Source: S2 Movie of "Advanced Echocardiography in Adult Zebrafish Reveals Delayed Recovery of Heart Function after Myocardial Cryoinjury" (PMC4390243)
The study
The authors set up a standard ultrasound examination of the adult zebrafish heart, with three imaging planes plus speckle-tracking of wall motion. They use it to measure heart function in control fish, in fish given drugs acting on beta-adrenergic receptors, and at intervals after part of the ventricle wall is frozen (cryoinjury).

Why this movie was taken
It is the example of the long axis view in a non-injured heart. The anaesthetised fish lies belly up, with the transducer held vertically over the body midline, giving a head-to-tail sagittal section. This is one panel of grey-scale B-mode ultrasound: brightness is echo strength, with no dye or fluorescent marker. The paper says this plane includes the ventricle and the bulbus arteriosus (outflow tract), but nothing is labelled in the frames. Printed labels read "control", "Series 2" and 40 MHz; the right-hand scale is depth in mm. The bottom counter runs from 1/100 to 100/100 and gives image number, not time; the frame interval is not stated. Fish were wild-type TE or Tg(myl7:GFP); which one is not stated.

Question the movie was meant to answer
What can be seen of the heart and its wall movement in this plane, and can the ventricle's outline be followed over time?

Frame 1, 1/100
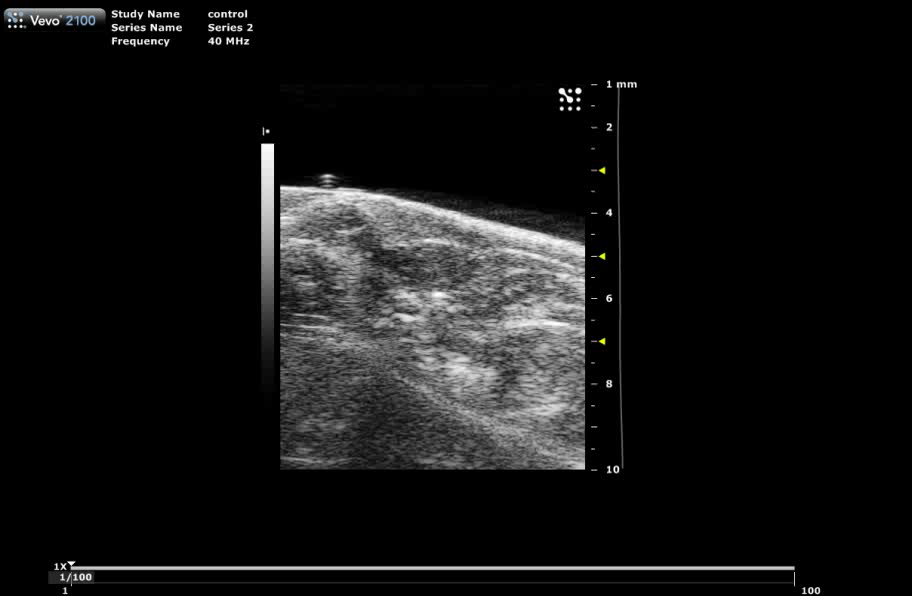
The adult zebrafish heart is a single-file pump: venous blood collects in the sinus venosus, passes through one atrium into one ventricle, and leaves through the elastic bulbus arteriosus toward the gills. In the ventricle, a thin compact outer wall encloses a mesh of muscular trabeculae, so contraction both draws the wall inward and squeezes blood from the spaces between them. The bulbus, largely smooth muscle and elastic tissue, stretches with each ejection and recoils to smooth gill flow. This control, uninjured heart provides the reference for later tests of beta-adrenergic drugs and cryoinjury, where changes in filling, ejection or regional wall motion would be measured.

Here the ventral body wall forms a strong, sloping echo at about 3.5–4.7 mm depth. Beneath it, a darker, speckled region at roughly 5–6 mm, bordered by a thin echo on its ventral side and brighter tissue dorsally, is probably the heart, most likely the ventricle. Its edge is incomplete, as expected where blood with nucleated red cells and trabeculae both scatter ultrasound at 40 MHz. I cannot yet separate the bulbus or atrium with confidence, and one still frame cannot show whether the ventricle is filling or ejecting; rhythmic movement should help define its border.

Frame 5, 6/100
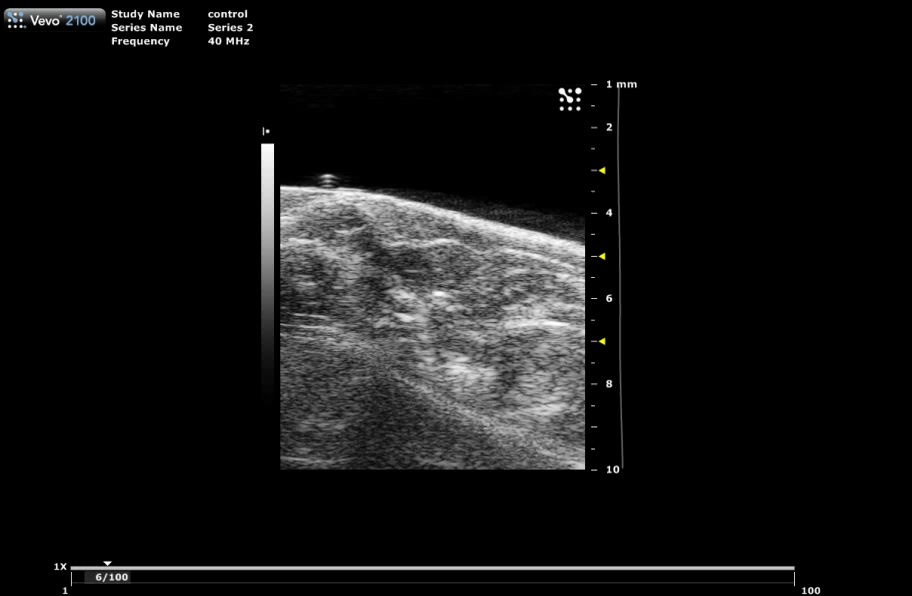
The candidate heart goes through two quick steps, probably a last stretch as it fills and then the start of contraction. From image 1 to 2–3 the middle of the ventral echo bulges outward by about 0.05 mm. By image 6 its end nearest the dark oblique gap has drawn back inward by nearly 0.1 mm while the far end stays out, leaving a longer, slightly wavy line. The body wall and the strong reflector at about 6.6 mm do not move, so this belongs to the heart rather than to the whole fish.

Beneath the line, the far half of the dark space brightens with fine echoes, whereas the gap end stays dark. Shortening myocardium, crowding its trabeculae together and squeezing blood from between them, would draw the wall in and add scattering at the same time. Tissue rotating through the thin ultrasound plane could also do this. I cannot yet assign systole or diastole firmly; a return to the starting pattern would support a cardiac cycle.

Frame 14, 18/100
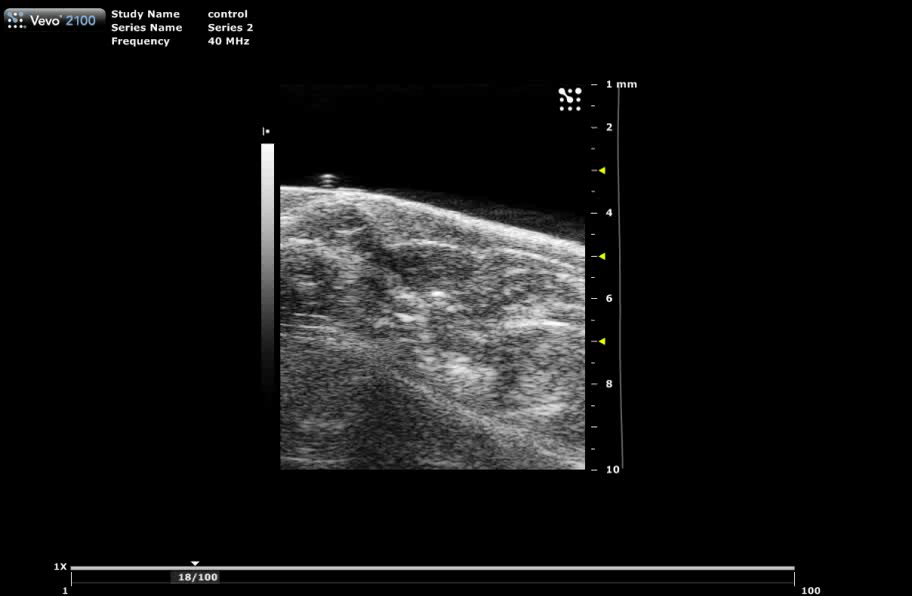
The candidate ventricle most likely finishes emptying and then comes to rest. Between images 10 and 13–14 the middle of the ventral echo, which had stayed out, drops inward by about 0.1 mm, turning the wavy line into a smooth arch. The extra echoes in the far half of the chamber fade over the same images, so the dark space reads as one coherent lens about 0.7 mm deep. From image 14 to 18 the arch does not move, and the body wall and deep reflectors hold still throughout.

An inward step of the wall fits the end of contraction better than refilling, which should push the wall outward. Trabeculae easing apart as tension falls could explain the fading echoes even if little blood has yet entered, but the movie shows no flow to confirm this. Rotation through the plane, or a neighbouring chamber filling beneath, remains possible. The ventral border can now be followed; the dorsal one remains uncertain.

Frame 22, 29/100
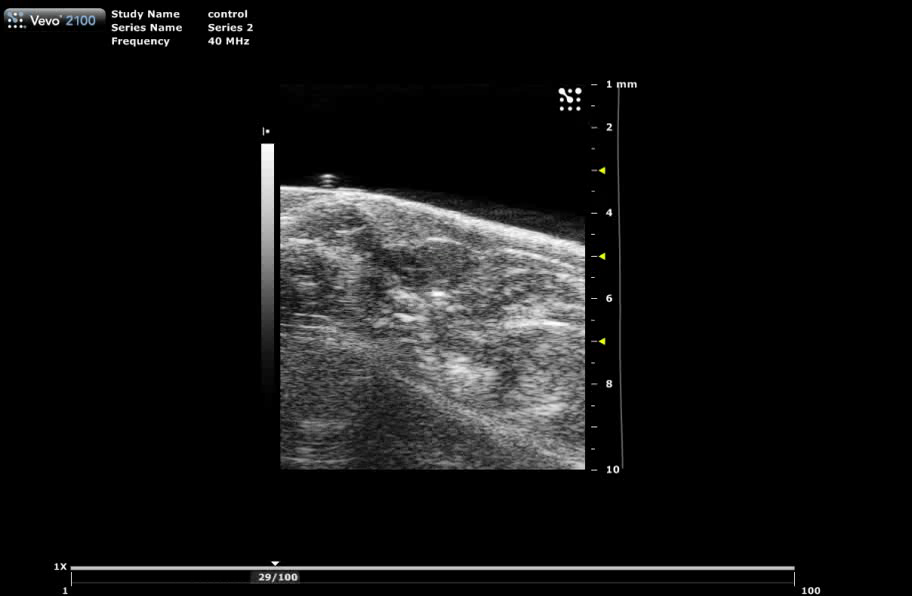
The candidate ventricle passes from a quiet phase into what is probably rapid late filling. Through image 25 the ventral arch stays still, as expected of relaxed myocardium with little net inflow; only a short echo inside the dark space, near the oblique gap, creeps ventrally by about 0.02 mm. From image 26 the arch moves outward, reaching nearly 0.1 mm by image 29, and it shortens as the chamber beneath becomes rounder. The body wall and deep reflectors keep their depth.

Atrial contraction probably drives this. In other adult zebrafish, Doppler shows that most ventricular filling occurs during atrial systole (PMC5278526). The bright tissue dorsal to the gap end also brightens briefly, so something moves there too, but neither the atrium nor flow is identifiable. A bulbus distended by ejection, or early ventricular rounding at the onset of contraction, could look similar.

The same rounded shape occurred near images 2–3, about 27 images earlier, so one cycle is probably complete. An inward step beginning at the gap end should follow.

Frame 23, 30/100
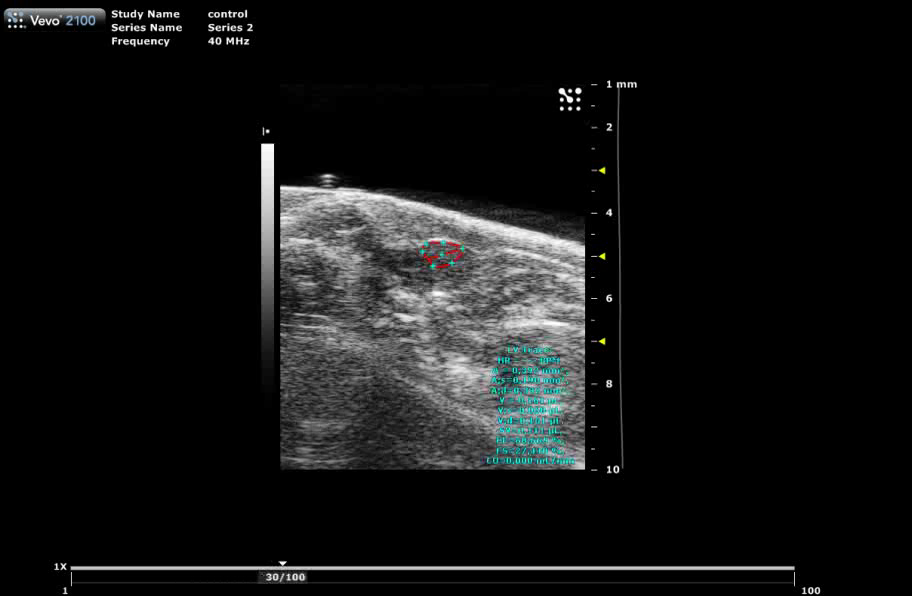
The ventricle is at or near its fullest. The tissue pattern barely changes from image 29, so the new information is the investigators' tracing, whose current area equals its diastolic value (about 0.39 mm²). That supports the late-filling reading and weakens the bulbus alternative, although it is the operators' judgement rather than independent evidence. The software's "LV" label is mammalian, as a fish has one ventricle.

The trace follows the ventral arch and encloses about 0.6 mm of depth and 1 mm of length. Its long axis runs from a broad side near the dark oblique gap to a narrow tip, so the operators probably placed the ventricular base near the gap and the apex away from it. The dark area between the trace and the gap, and dorsal to the trace, is left out. In other zebrafish the bulbus lies dorsocranial and the atrium dorsal to the ventricle (PMC5278526), so these are its likeliest occupants.

The overlay is blurred, but it gives a systolic area near 0.19 mm² and an ejection fraction near 69%. Emptying would therefore roughly halve the section. The volumes assume a chamber shape. Zero cardiac output reflects the missing heart rate, not absent ejection.

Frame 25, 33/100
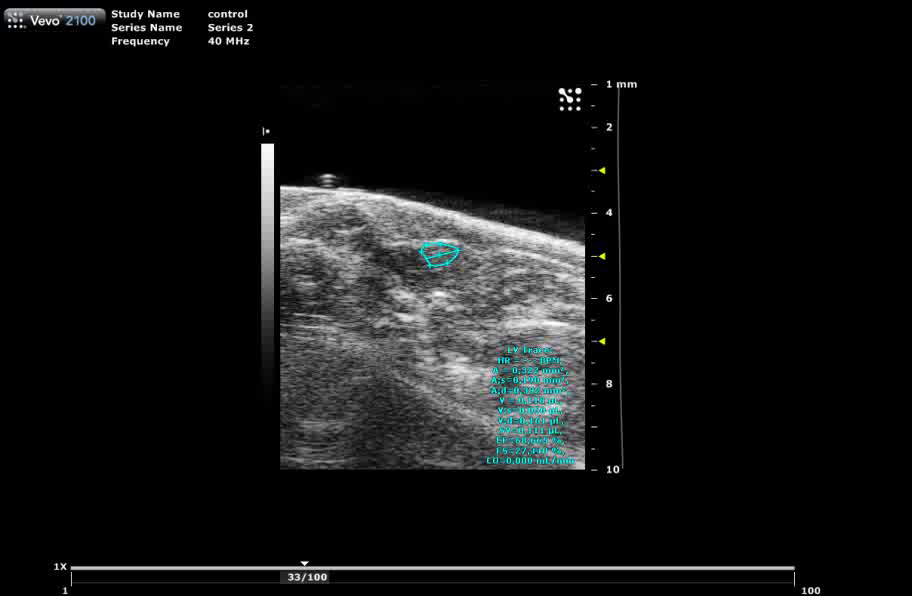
The ventricle has probably begun to eject. Its traced area falls only about 1% from image 30 to 31 (0.392 to 0.388 mm²), then to 0.322 mm² by image 33, a loss of about 18%. A near-constant size followed by rapid shrinkage fits myocardium building pressure before blood leaves, but the unknown frame interval and the tracing method cannot show an isovolumic phase.

The outline shortens at its apical tip by roughly 0.1 mm. The tissue agrees in part: the ventral echo draws inward by about 0.05 mm at the end near the oblique gap, the presumed base, while its middle and apical parts stay out. Contraction starting at the base would do this, with the apical tip pulled toward it as the muscle shortens. The body wall and deep reflectors do not move. The trace positions may be interpolated, so the wall step is the more independent evidence.

The estimated volume drops from 0.161 to about 0.118 µL, roughly 40% of the listed stroke volume, so emptying appears incomplete. The bulbus cannot be seen receiving this blood.

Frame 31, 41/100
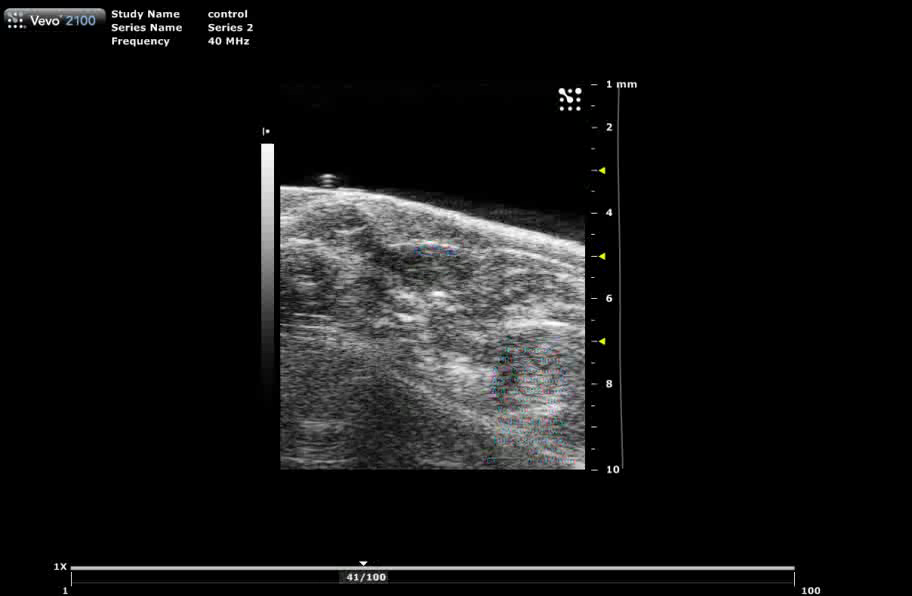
The ventricle has probably gone on emptying and reached the end of ejection by about images 39–41. The traced section falls by about a tenth from image 33 to 35, to 0.24 mm² by image 37 and to about 0.2 mm² by image 39, close to the listed systolic 0.19 mm². Its apical tip moves toward the base by roughly 0.2 mm, and its depth falls from about 0.55 to 0.43 mm as ventral and dorsal borders approach each other almost equally. Contracting myocardium and closing trabecular spaces would explain this.

The tissue supplies its own sign: between images 37 and 39 the middle and apical parts of the ventral echo, until then held outward, drop inward by nearly 0.1 mm to form a smooth arch. The same drop at images 10–13 therefore probably marked the end of an earlier ejection.

By image 41, with the trace gone, a dark lens lies under the arch and extends well dorsal of where the trace ended. Much of it is probably not ventricular cavity; the atrium, dorsal to the ventricle in zebrafish (PMC5278526) and filling during ejection, is the likeliest neighbour. Valves and flow are not visible to decide.

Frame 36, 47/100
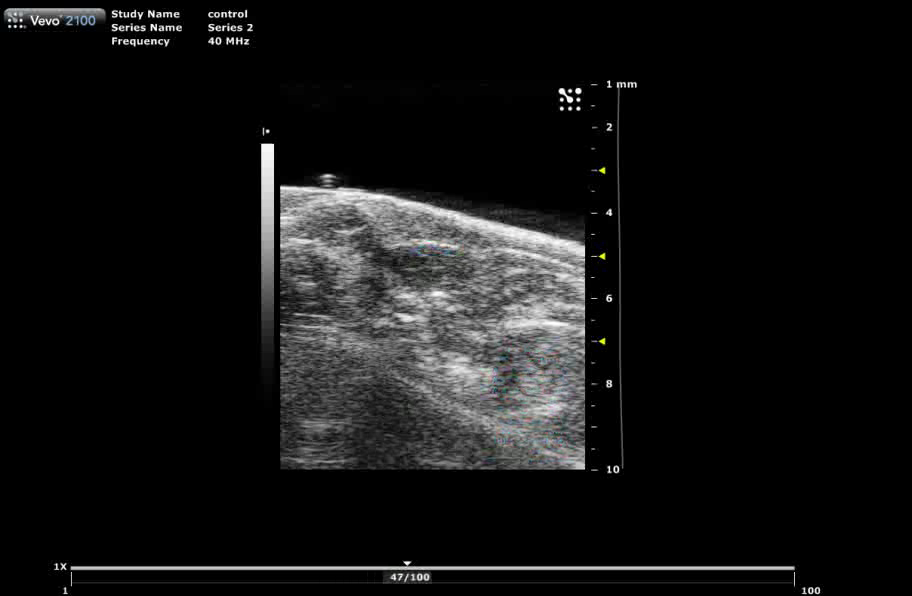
The heart has settled into a quiet phase. From image 41 to 47 neither the ventral arch nor the bright tissue dorsal to the lens travels measurably, although leftover overlay covers part of the arch. This hold, after the emptying traced over images 30–39, resembles images 14–25 and fits relaxed myocardium waiting for its next atrial beat.

Relaxed need not mean refilled. The arch rests about 0.1 mm inward of its position at the fullest state, and in other adult zebrafish little blood enters early in diastole, with early inflow far slower than the atrial wave (PMC5278526). The ventricle may therefore stay small until the atrium contracts. The short echo inside the lens near the oblique gap creeps ventrally by about 0.02 mm, as it did before image 25, which would fit a neighbouring chamber, perhaps the atrium, slowly filling beneath.

The rounded states at about images 2 and 29, and the inward drops at about 12 and 38, both lie some 27 images apart. A regular beat would bring the next rounding near image 56.

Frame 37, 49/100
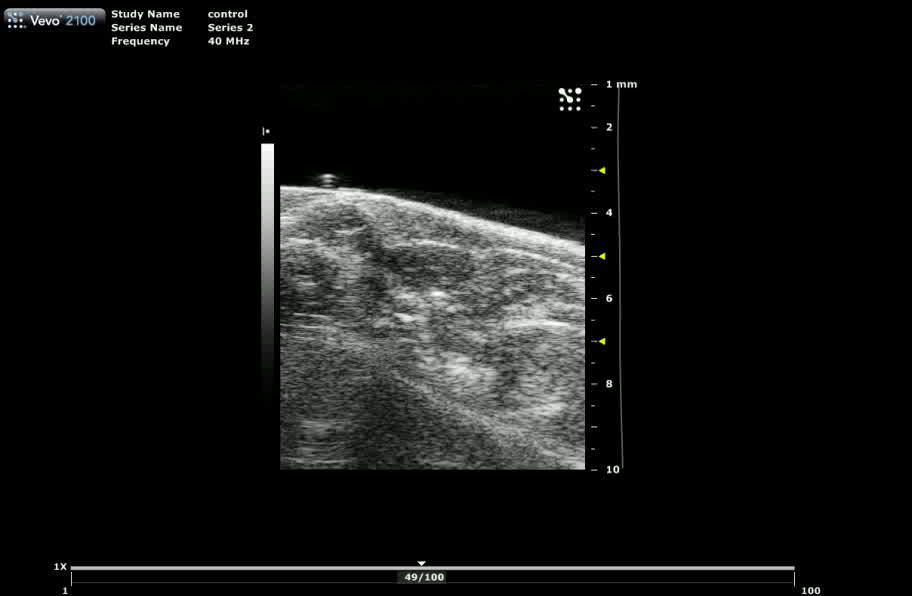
The ventricle probably remains in its quiet, relaxed phase, with no clear filling or ejection between images 47 and 49. The echo-poor lens still lies under the ventral arch, about 0.7 mm deep and tapering toward the dark oblique gap. The arch stays near 4.7 mm depth, and the bright tissue dorsal to the lens does not move. The lens looks cleaner, but this comes with video residue clearing from its ventral edge, so it is not evidence that blood has entered or trabeculae have spread.

Image 49 is clean and still resembles images 17–25, which supports resting myocardium awaiting atrial contraction, with the adjacent atrium possibly forming part of the lens. The late filling expected near image 56 is still untested.

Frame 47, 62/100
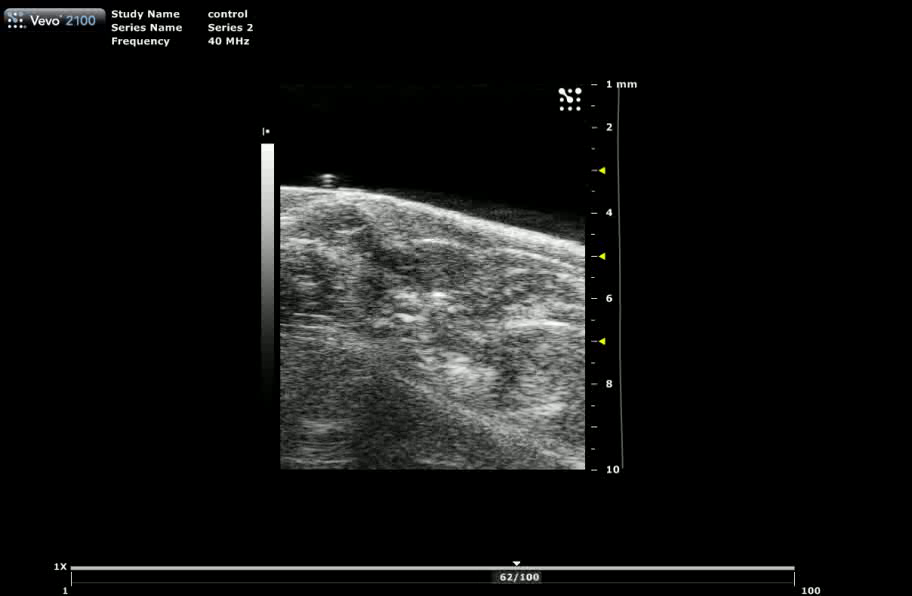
The ventricle probably receives its late, atrially driven filling again here, later than a fixed 27-image beat would give. The ventral arch stays put through image 59, extending the quiet phase to about 20 images, compared with about 12 before image 25. It then moves outward by about 0.05 mm at images 61–62, while the chamber becomes rounder and the body wall stays still. The bright reflectors dorsal to the gap end brighten at the same moment, as they did near image 29. Blood pushed between relaxed trabeculae by the atrium would explain this.

The rest was not wholly still: the short echo inside the lens near the oblique gap crept ventrally by another 0.07 mm or so, further than in the shorter rest. A neighbouring chamber, perhaps the atrium, filling for longer would fit, though flow is invisible.

The cycle therefore repeats, but its rest varies. In other work, anaesthetised adult zebrafish show larger beat-to-beat variation than mice and humans (PMC7219707).

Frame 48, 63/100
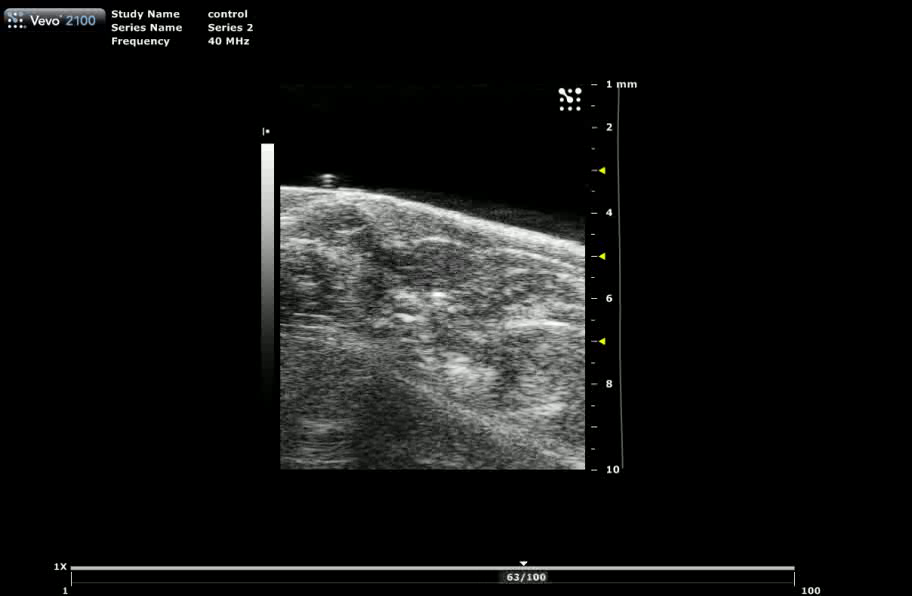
The ventricle is still filling and probably reaches, or nearly reaches, its fullest state. From image 62 to 63 the ventral arch moves outward by a further 0.04 mm along its length and becomes a short, clear bulge, while the body wall does not move. Image 63 now resembles image 29, one image before the operators' trace gave its diastolic area. Atrial contraction stretching relaxed myocardium would explain a step this quick; early rounding as the ventricle builds tension is the alternative, and neither pressure nor valves can be seen.

The chamber interior looks smoother and faintly tinted, which is a video effect and does not show a change in blood or trabeculae.

If ejection follows as before, the ventral echo should draw inward first at the end near the oblique gap, the presumed base.

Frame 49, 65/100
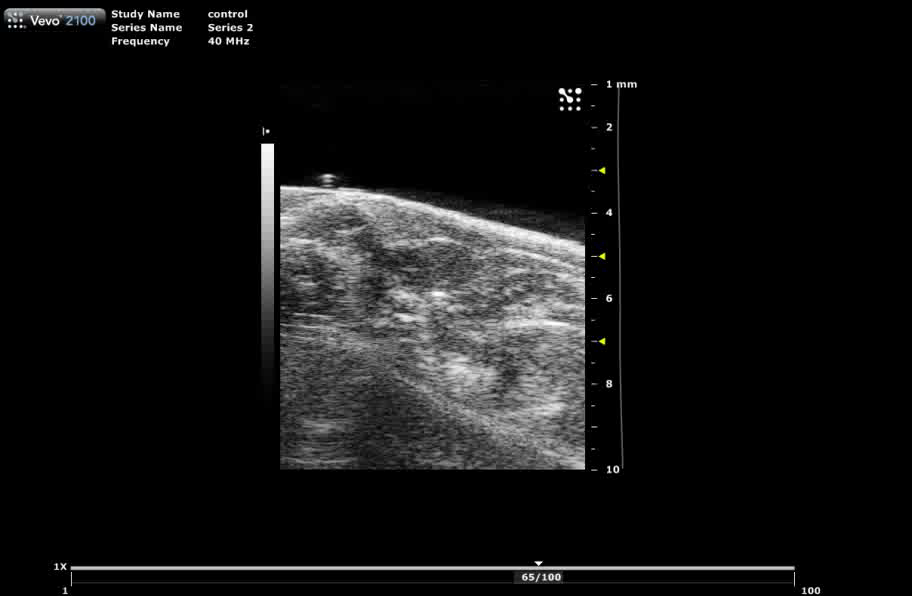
The ventricle is probably crossing from its fullest state into early contraction. Between images 63 and 65 the outward bulge of the ventral arch shifts toward the apical end: the part nearer the oblique gap draws in slightly, by about 0.02 mm, while the middle moves out by a similar amount. Over the same images the short echo inside the chamber near the gap moves dorsally by about 0.05 mm, as it did when the ventricle filled and began to eject near images 29–33. The body wall and the reflector near 6 mm hold their depth.

Contraction starting at the presumed base, and pushing blood toward a still relaxed apex, could shift the bulge this way. Filling that has not quite finished at the apical end would look similar. These steps are small, and the picture sharpens throughout at image 65, so the coarser texture inside the chamber is not evidence that trabeculae are crowding. Clear inward travel at the gap end in the next images would confirm ejection.

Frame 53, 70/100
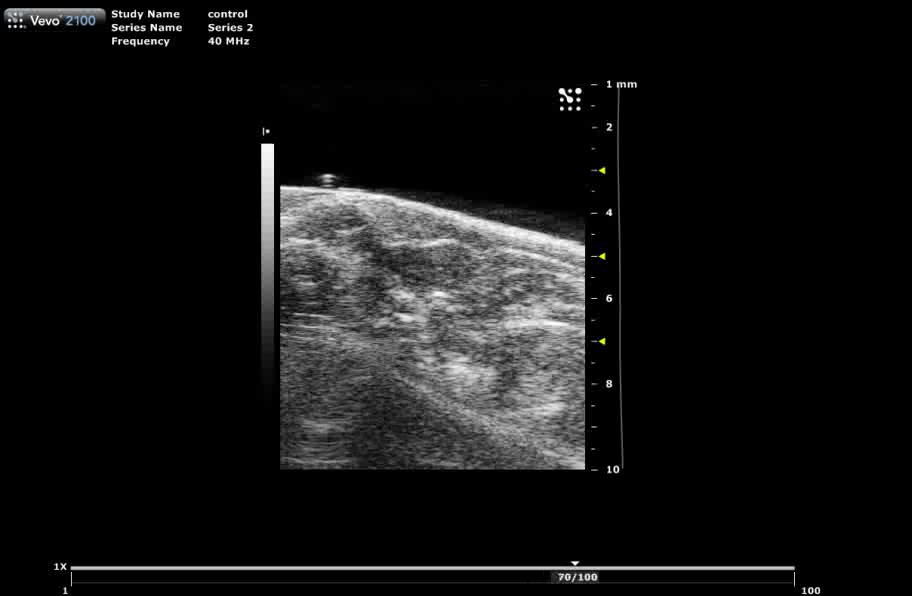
The ventricle is probably ejecting. Between images 65 and 70 the ventral echo draws inward by about 0.1 mm at the end near the dark oblique gap, the presumed base, while its middle and apical parts stay out. The short bulge thereby becomes a long, wavy line, as it did by image 6. The body wall and the reflectors near 6 mm hold still.

The far, apical half of the chamber becomes brighter with fine echoes over these images, while the space near the gap stays dark. Trabeculae crowding together as blood is squeezed from between them would add scattering in this way, so wall and interior now agree. Tissue rotating through the plane remains possible.

Optical mapping of adult zebrafish hearts in one study found the ventricle activated from base to apex (PMC3439475), although others report the reverse. Basal wall moving first would fit the former, if the gap end is indeed the base. The ventricle's dorsal border remains unresolved without a trace, so the amount ejected is not shown.

